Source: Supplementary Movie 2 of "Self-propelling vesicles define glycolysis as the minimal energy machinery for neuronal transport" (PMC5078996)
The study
The authors ask how fast axonal transport of vesicles is supplied with energy in neurons, and test whether enzymes of glycolysis have a role in it, using brain vesicle fractions, cultured neurons and in vitro assays.

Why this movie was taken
It belongs to a series in which enzymes of the later, ATP-producing phase of glycolysis are silenced one at a time by siRNA. Here the target is phosphoglycerate kinase (PGK). Embryonic rat cortical neurons carry BDNF-mCherry, a cargo that marks secretory vesicles, and grow in microfluidic chambers; only axons reach the filmed distal part of the microchannels. Two panels: left, control siRNA (Si-CTRL); right, PGK siRNA (Si-PGK). Vesicles appear as dark spots on a light background. Spinning-disk confocal, one image every 0.2 s for about 30 s (150 frames; printed clock 0 to 29 s). Scale bar 5 µm. Which end of each panel lies towards the cell body is not stated.

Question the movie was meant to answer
How do BDNF-mCherry vesicles move along the axon in each condition, and does their movement differ between control and PGK siRNA?

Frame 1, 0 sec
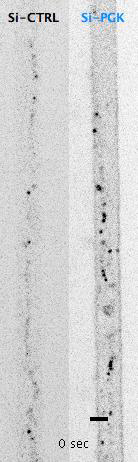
Cortical axons run through these microchannels carrying BDNF-mCherry, which marks secretory vesicles. From other work, such vesicles travel along microtubules, with kinesins pulling them toward the axon tip and dynein toward the cell body, often at about 1 µm/s or faster. Each motor step costs roughly one ATP, so a vesicle crossing tens of micrometres needs thousands of them. That ATP could come from mitochondria, which sit at scattered sites along the axon, or from glycolysis, whose enzymes have been found on vesicles themselves. PGK transfers a phosphate from 1,3-bisphosphoglycerate to ADP, making the first ATP of the pathway's payoff phase. Silencing it asks whether motors depend on ATP made at this step.

At 0 s, the control axon holds a few well-separated bright vesicles among many faint puncta strung along its path. The Si-PGK channel holds more bright vesicles, several in short rows or tight clumps. Such grouping would fit cargo that has stalled and piled up, but it could equally reflect higher BDNF-mCherry expression, more axons in the channel or ordinary resting sites. A single frame cannot separate moving from paused vesicles, so transport in either condition is still unknown.

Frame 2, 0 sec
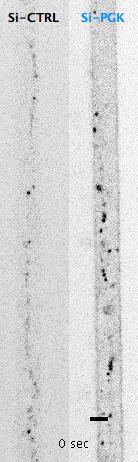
Most BDNF-mCherry vesicles in both axons hold their positions across this interval, which lasts less than a second. In that time a motor running at 1 µm/s would carry a vesicle only a fraction of a micrometre, so staying in place does not yet mean being stalled. In the Si-PGK channel, the clumps and the short row of vesicles remain where they were. The small vesicle beside the scale bar may have shifted by about half a micrometre or slightly more. That would fit a brief motor-driven step, but so would jitter of a tethered vesicle or two overlapping vesicles changing in brightness.

In the control axon, the brighter vesicles also stay put, while several faint puncta dim or appear. Faint vesicles could be moving or slipping out of focus, but detection noise would look the same, so none can be tracked as a run. Neither axon yet shows sustained transport, and the effect of losing PGK remains open.

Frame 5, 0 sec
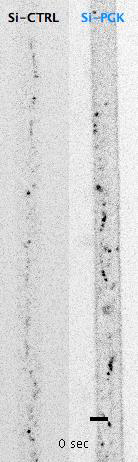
At least one BDNF-mCherry vesicle in the Si-PGK channel is now being actively transported. The vesicle beside the scale bar advances about 2.4 µm away from the large clump in similar steps over roughly 0.6 s, close to 4 µm/s. That is fast but plausible for a motor-driven run on a microtubule. Steady progress in one direction argues against jitter or flicker, so the earlier possible shift was probably the start of this run. Kinesin or dynein could be pulling it, since the cell-body end is unknown.

Two other spots in the same channel resolve into separate vesicles. At the far end, one compact spot becomes two about 1.5 µm apart: one holds its place while the other moves the opposite way to the runner. Beside the upper clump, a bright spot leaves a faint vesicle behind while the rest moves about 1.5 µm toward the clump and reaches its edge. Cargo thus moves both ways here, while the bright cores of both clumps and the control axon's bright vesicles stay put.

PGK siRNA therefore has not abolished transport. Residual PGK or mitochondrial ATP could power these movements, and they say nothing about average speed.

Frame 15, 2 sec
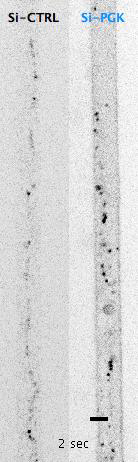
The runner in the Si-PGK channel keeps its motors working. It covers roughly another 7 µm in the same direction in about 2 s, taking its run to near 10 µm at 3 to 4 µm/s. It passes a vesicle resting to one side without pausing, so that neighbour probably sits on a different track or axon. A run this long confirms processive motor transport and shows that some ATP still reaches these motors after PGK siRNA. In the row of vesicles farthest from the runner, the middle one holds still at first, then late in the interval moves about 1.5 µm the opposite way, toward its neighbour. The large clumps remain, though some of their edge vesicles shift or merge.

The control axon shows transport too. A vesicle enters at the end of the filmed stretch and covers about 6 µm in 1 s, overlapping a faint resident punctum as it nears the lowest bright vesicle. Between the topmost bright vesicles and the mid-axon one, a faint structure stretched over several micrometres slides about 4 µm the opposite way, near 2 µm/s. It could be a tubular carrier or a short train of vesicles. The bright control vesicles stay put. Cargo therefore moves both ways in both conditions.

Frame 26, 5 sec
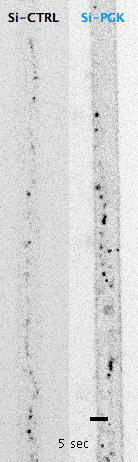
The control axon now shows clear transport of its own. The vesicle seen approaching the lowest bright one reaches it, merges in the image and emerges on the far side, ending about 4 µm beyond. That is nearly 6 µm in under 3 s, fastest at first and then slower. The simplest reading is that motors carried it past a docked vesicle, although the two could have swapped roles while overlapping. Most other bright control vesicles stay put.

In the Si-PGK channel, a vesicle from the short row between the two large clumps leaves its neighbours and travels about 5 µm in roughly 2 s, opposite to the earlier runner. It then slows and stops level with two resting vesicles, as if its motors had disengaged or it had tethered. The earlier short hop ends with that vesicle joining its stationary neighbour, and both clumps remain.

Motors thus still drive micrometre-per-second runs in both directions after PGK siRNA. Runs of similar speed in both panels leave open whether PGK loss changes how often vesicles move or their average speed.

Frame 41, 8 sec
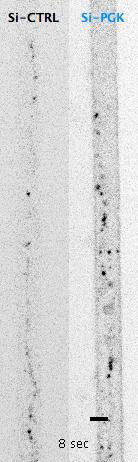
Most motor activity in the Si-PGK channel now takes the form of short hops and slow creeping instead of long runs. In the row between the two large clumps, a vesicle closes the 2 µm gap to its brighter neighbour within about a second, and the two stay together. This shows that a cluster can grow by mobile cargo stopping beside docked cargo, although overlap does not show that membranes fuse. Just below the upper clump, a vesicle becomes distinct about 2 µm from the clump's edge, next to a faint resident, then moves toward the clump and almost touches it. It may have slipped out of the clump and turned back, or it may have parted from the faint resident.

At the level where the previous run ended, the vesicle nearest the channel wall creeps about 1.3 µm over 3 s, far slower than the earlier runs. Low ATP could slow it, but so could drag or opposing motors.

The control axon's vesicle that passed its docked neighbour now sits still, and the other bright ones remain parked. Pausing thus occurs in both conditions and cannot be attributed to PGK loss.

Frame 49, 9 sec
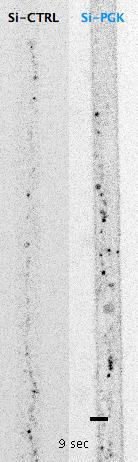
The paused control vesicle has motors that can re-engage. The vesicle that passed its docked neighbour near the lower end of the axon leaves its resting place and runs on in the same direction, covering nearly 7 µm in about 1.4 s, close to 5 µm/s, before slowing at a site where a faint punctum already sat. Its stop of a few seconds was therefore a pause in a processive run, while its docked neighbour and the other bright vesicles stay put. Behind it, more cargo enters the filmed stretch and creeps about 2–3 µm toward the docked neighbour.

In the Si-PGK channel, the vesicle beside the upper clump merges with it, so the clump tightens. The clump then loosens as a vesicle appears on its far side, about 2 µm from the bright member that stays behind. The simplest reading is that one vesicle is passing through the clump, opposite to the first runner, although a clump member could have left in its place. Among the three level vesicles, one creeps nearly 1 µm and the middle one shifts about 1 µm the opposite way, which rules out simple drift. Weak or competing motors, or loose tethers, could explain these slower shifts.

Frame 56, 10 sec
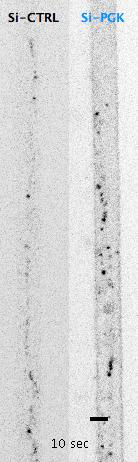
The vesicle on the far side of the upper Si-PGK clump now runs clear of it and moves about 3.5 µm in under 1.5 s, opposite to the first runner. It travels at 2–3 µm/s, passes a faint neighbour and draws close to the next vesicle in the row, while the brightest clump member stays put. The clump's loosening was therefore moving cargo, probably the vesicle that had merged with the clump's other side. Docked cargo does not block the track, and this vesicle keeps usable motors and enough ATP after PGK siRNA. The vesicle left on the clump's near side and the middle of the three level vesicles creep only about 0.7 µm in the same direction, so local drag or tethering probably differs between cargoes.

In the control axon, the vesicle that had just stopped at the faint punctum barely moves at first, then continues about 4 µm in the same direction, mostly within the final 0.6–0.8 s. The punctum itself could have left instead, since they overlapped. Either way, it is a fast run, but one vesicle per axon cannot establish a difference between conditions.

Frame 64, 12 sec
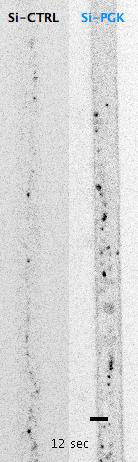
The control runner makes the fastest run so far. It crosses about 11 µm in 1.6 s, near 7 µm/s, along one unbroken path, so its identity is secure although it dims. At the same time another control vesicle undocks: the bright one parked between the lowest and mid-axon vesicles since the start leaves its site and travels 4–5 µm at nearly 3 µm/s toward the approaching runner. A faint punctum stays where it had been. Opposite runs in one axon fit kinesin-led and dynein-led transport working side by side.

In the Si-PGK channel, the vesicle that came through the upper clump continues about 3 µm the same way. It overlaps the next vesicle in the row, leaves it behind and reaches the large bright spot beyond. At the lower clump, a small vesicle appears to begin beside the outermost bright vesicle, merges with it in the image, then emerges on the far side. It covers 3–4 µm in about a second or slightly longer, in the first runner's direction, and slows at the end. The bright neighbour creeps only about 0.6 µm the same way. Cargo can thus travel past docked vesicles in either direction after PGK siRNA, which makes a general lack of ATP an unlikely reason for the clumping.

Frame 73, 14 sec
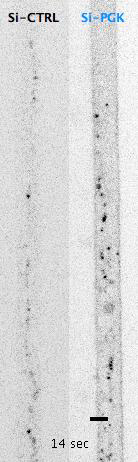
Motors separate the pair of Si-PGK vesicles that an earlier hop had brought together. One leaves its docked partner, covers about 4 µm in roughly 1.5 s, opposite to the first runner, and stops just short of one of the three level vesicles. Its partner creeps less than 1 µm the other way. Their association was therefore reversible, and overlap did not mean fusion. The vesicle that came through the upper clump overlaps the large bright spot beyond it and emerges about 2 µm past it, where it pauses.

The small vesicle that left the lower Si-PGK clump also resumes its course, moving more than 4 µm away at up to about 3 µm/s, so its earlier slowing was a pause. The vesicle below the uppermost bright one creeps about 1.5 µm in the same direction, much more slowly.

In the control axon, the runner advances another 7–8 µm along the same path at 5–6 µm/s, then stops. Its stop-and-go travel since entering the filmed stretch now totals roughly 41 µm in 12 s. The vesicle moving the opposite way covers about 1 µm more and docks at a new site. Si-PGK runs have been shorter or slower than the runner's, but one control vesicle cannot establish a difference.

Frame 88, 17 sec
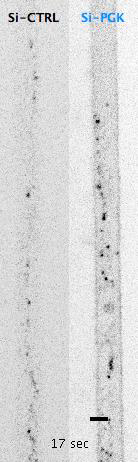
Motors, or a tether under tension, shift the uppermost bright Si-PGK vesicle, which had been parked. It stays still for over a second, then speeds up and covers about 1.6 µm toward the upper clump, reaching 1–2 µm/s. PGK siRNA has therefore not permanently stalled this cargo. The small vesicle next in line creeps less than 1 µm the same way. In the opposite direction, the vesicle that came through the upper clump and paused beyond the large bright spot moves on, covering about 2 µm in the first second before slowing, and ends about 3.5 µm farther along. Its stop-and-go journey since it was first distinct below the clump is now about 17 µm in 10 s. The vesicle that left its row partner slips back more than 1 µm, then returns toward the level vesicles. These opposed movements rule out drift of the axon or the field, while the brightest vesicles of both clumps stay docked.

In the control axon, the long-distance runner now pauses. It slips back about 1.5 µm, waits over a second, then moves about 3.5 µm forward. The other bright control vesicles remain parked. Pausing and restarting thus occur in both conditions, so any PGK effect would need run lengths and speeds from many vesicles.

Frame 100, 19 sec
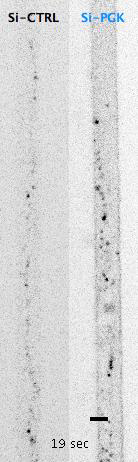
The long-distance runner in the control axon re-engages its motors and moves on in the same direction. It covers about 5 µm in 0.8–1 s, then stops and stays put for well over a second. Its travel so far consists of fast bursts separated by pauses and totals about 48 µm since it entered, while the other bright control vesicles stay docked.

In the Si-PGK channel, cargo among the level vesicles hops about 1.2 µm in 0.4 s, nearly 3 µm/s, then pauses and separates into two fainter vesicles. One advances about another 2 µm toward the upper clump, opposite to the first runner; the other creeps less than 1 µm. That bright spot therefore probably held two overlapping vesicles, one of them the cargo that had left its row partner. Farther along, one of a neighbouring pair shifts about 1 µm the other way, toward its docked partner. Beyond the large bright spot, the vesicle that came through the upper clump creeps about 2 µm farther over the interval, bringing its journey to about 19 µm in 12 s.

Motors thus still carry cargo far after PGK siRNA, but this vesicle averages about 1.6 µm/s, pauses included, against nearly 3 µm/s for the control runner. Whether that reflects limited ATP, local tethering or direction of travel cannot be told here.

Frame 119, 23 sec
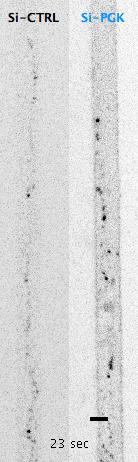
Two control vesicles travelling toward each other meet on the same stretch of axon. The long-distance runner advances about 2 µm, slips back as far, then moves forward again; the vesicle that undocked earlier leaves its second site and comes the other way. They overlap for about 0.4 s and part. One spot ends about 8 µm beyond the runner's last stop, in its direction, and grows too faint to follow with confidence. The other stops near the meeting point. Smooth speeds suggest that they passed each other, but the dimmer spot heads the runner's way, so both may instead have turned back. The mid-axon and lowest bright vesicles remain parked.

Two Si-PGK vesicles that had just separated are also brought back together. The trailing one closes the 2 µm gap, mostly in a burst near 3 µm/s, and the combined spot moves about 1 µm to the edge of the upper clump, opposite to the first runner. One vesicle then merges with the clump and a faint one stays outside. About a second later a punctum emerges on the clump's far side and brightens over faint cargo already there, so cargo has probably crossed the clump again, nearly 9 µm in under 4 s.

Among the level vesicles, the middle one waits over a second, then travels about 2 µm in the first runner's direction and stops.

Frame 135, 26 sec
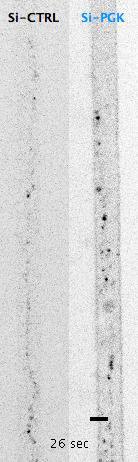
Motors carry one small Si-PGK vesicle past a docked neighbour. Below the uppermost bright vesicle, two touching vesicles part. One moves opposite to the first runner, covers 2–3 µm, nearly stops, then restarts. It reaches the bright vesicle and overlaps it, and a punctum then emerges on the far side, giving about 6–7 µm in 3 s with a burst of about 4 µm/s on the way. The bright vesicle shifts only about half a micrometre, although the two could have exchanged roles while overlapped. The other partner creeps about 1.5 µm the opposite way. Stop-and-go travel like the control runner's can therefore persist after PGK siRNA. The upper clump becomes compact again, with fainter cargo on its far side, and the lower clump stays docked.

In the control axon, the vesicle that had stopped near the meeting point restarts and moves nearly 8 µm toward the lowest bright vesicle, with a burst near 4 µm/s before it slows. This is a clear run opposite to the long-distance runner's, so control cargo also travels both ways. Fainter cargo beside the lowest bright vesicle creeps the other way at about 1 µm/s. The mid-axon and lowest bright vesicles remain parked.

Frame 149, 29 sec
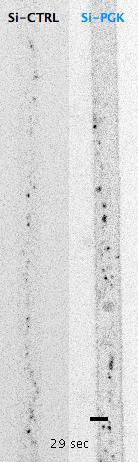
Motors, probably working against drag, carry the uppermost bright Si-PGK vesicle about 2.4 µm toward the upper clump. It advances steadily near 1 µm/s, leaving fainter cargo behind. This slow creep contrasts with a faster burst elsewhere: a small vesicle beyond the lower clump travels 6–7 µm opposite to the first runner in about 1.4 s, near 4.6 µm/s. It arrives beside another that has crept the same way at about 1 µm/s. Neighbouring cargoes thus reach the same place at very different speeds. The lower clump's outermost vesicle shifts about 1.5 µm outward, then slips back, fitting an elastic tether or opposing motors. A vesicle also sharpens about 3.5 µm from the upper clump's brightest member, but its origin is unclear.

In the control axon, a vesicle advances about 5 µm toward the mid-axon docked vesicle, in a burst and then slowly. It travels in the long-distance runner's direction, but cannot be linked to it. The vesicle that had run toward the lowest bright one creeps another 3 µm the same way, so slow travel occurs without PGK silencing too.

PGK siRNA thus leaves bidirectional transport running. The control's longest run hints at a deficit, but judging average speed needs many axons.

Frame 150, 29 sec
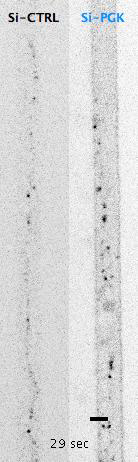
BDNF-mCherry cargo in both axons mostly holds its place over this last step of about 0.2 s, so no new run can be claimed. In the Si-PGK channel, the elongated lower clump still shows the closely packed peaks that have held nearly the same places since the start. The clump is therefore probably several docked vesicles side by side rather than one fused compartment. The clump's outermost vesicle stays within a few tenths of a micrometre, which fits the tethering suggested by its earlier slip back. The pair beside the scale bar also stays together, but its two members have only just arrived, so whether they have docked is not yet known.

In the control axon, the mid-axon and lowest bright vesicles remain parked, and the faint punctum beside the mid-axon one persists. The vesicle approaching the mid-axon one may advance about half a micrometre more.

The movie thus ends with docked and mobile cargo having coexisted in both conditions. PGK siRNA did not abolish transport here, but whether it lowers average speed cannot be judged from these two channels.

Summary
BDNF-mCherry vesicles alternate between docking and ATP-dependent runs, presumably along microtubules. In the Si-PGK axons, one vesicle ran about 13 µm at roughly 3.5 µm/s and left the field by 4 s, and another moved 5 µm the opposite way by 5 s. The longest Si-PGK journey covered about 19 µm between 7 and 20 s (1.6 µm/s, pauses included), apparently through the upper clump and past the large bright spot beyond it. A second vesicle left the short row at 13 s and probably crossed the same clump by 23 s, about 18 µm. The clumps' brightest members stayed docked, while the uppermost bright vesicle crept toward the upper clump between 16 and 29 s.

In the control axon, a runner entered at 2 s, passed a docked vesicle by 5 s and travelled about 48 µm by 19 s in bursts and pauses. A bright vesicle parked until 11 s undocked and ran the opposite way. The two met at 22 s, and cargo continued in both directions. The lowest and mid-axon bright vesicles stayed nearly still.

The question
The movie answers this partly. It clearly shows how vesicles move: fast bursts, pauses, slow creeping and docking in both conditions, with runs in both directions in both.

PGK siRNA did not abolish transport. The control runner averaged nearly 3 µm/s, pauses included, with a burst near 7 µm/s at 11–12 s; the fastest clear Si-PGK run reached about 4.6 µm/s (28–29 s). That hints at slower, shorter travel after PGK siRNA. However, the control's opposite-moving vesicle averaged only about 1 µm/s if it was one vesicle throughout, so the ranges overlap, and the hint rests on one runner. For comparison, moving BDNF-GFP in axons of cultured cortical neurons averaged 0.73 µm/s (PMC1180452). The channels also differ in vesicle number, and knockdown is not shown. Average speed needs kymographs from many axons.

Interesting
First, moving cargo appears to pass through Si-PGK clumps (8–12 s and 22–23 s), and vesicles join and leave neighbours (8–23 s). The clumps are thus not traffic jams that block the track. They may be reversible docks, such as presynaptic sites, where neuropeptide vesicles slow and pause in mouse cortex (PMC9718525), or mitochondrial sites. I am fairly confident of the exchange but not of the cause, and vesicles could swap identity while overlapped. Co-imaging synaptic and mitochondrial markers in both conditions would test this.

Second, neighbouring vesicles creep or burst at the same time, in opposite directions. This suggests that local tethering or motor engagement matters alongside energy supply. Confidence is moderate. Imaging microtubules and an ATP sensor with the cargo, then restoring siRNA-resistant PGK, could separate these causes.

Third, a dim, rounded body 2–3 µm wide persists between the short row and lower clump in Si-PGK, shifting about 1 µm by 29 s. It could be a swollen endolysosome, an axonal swelling or simply out-of-focus cargo. Confidence in its nature is low. Z-stacks with LAMP1 and membrane labels, across many control and Si-PGK axons, would show what it is and whether PGK loss promotes it.

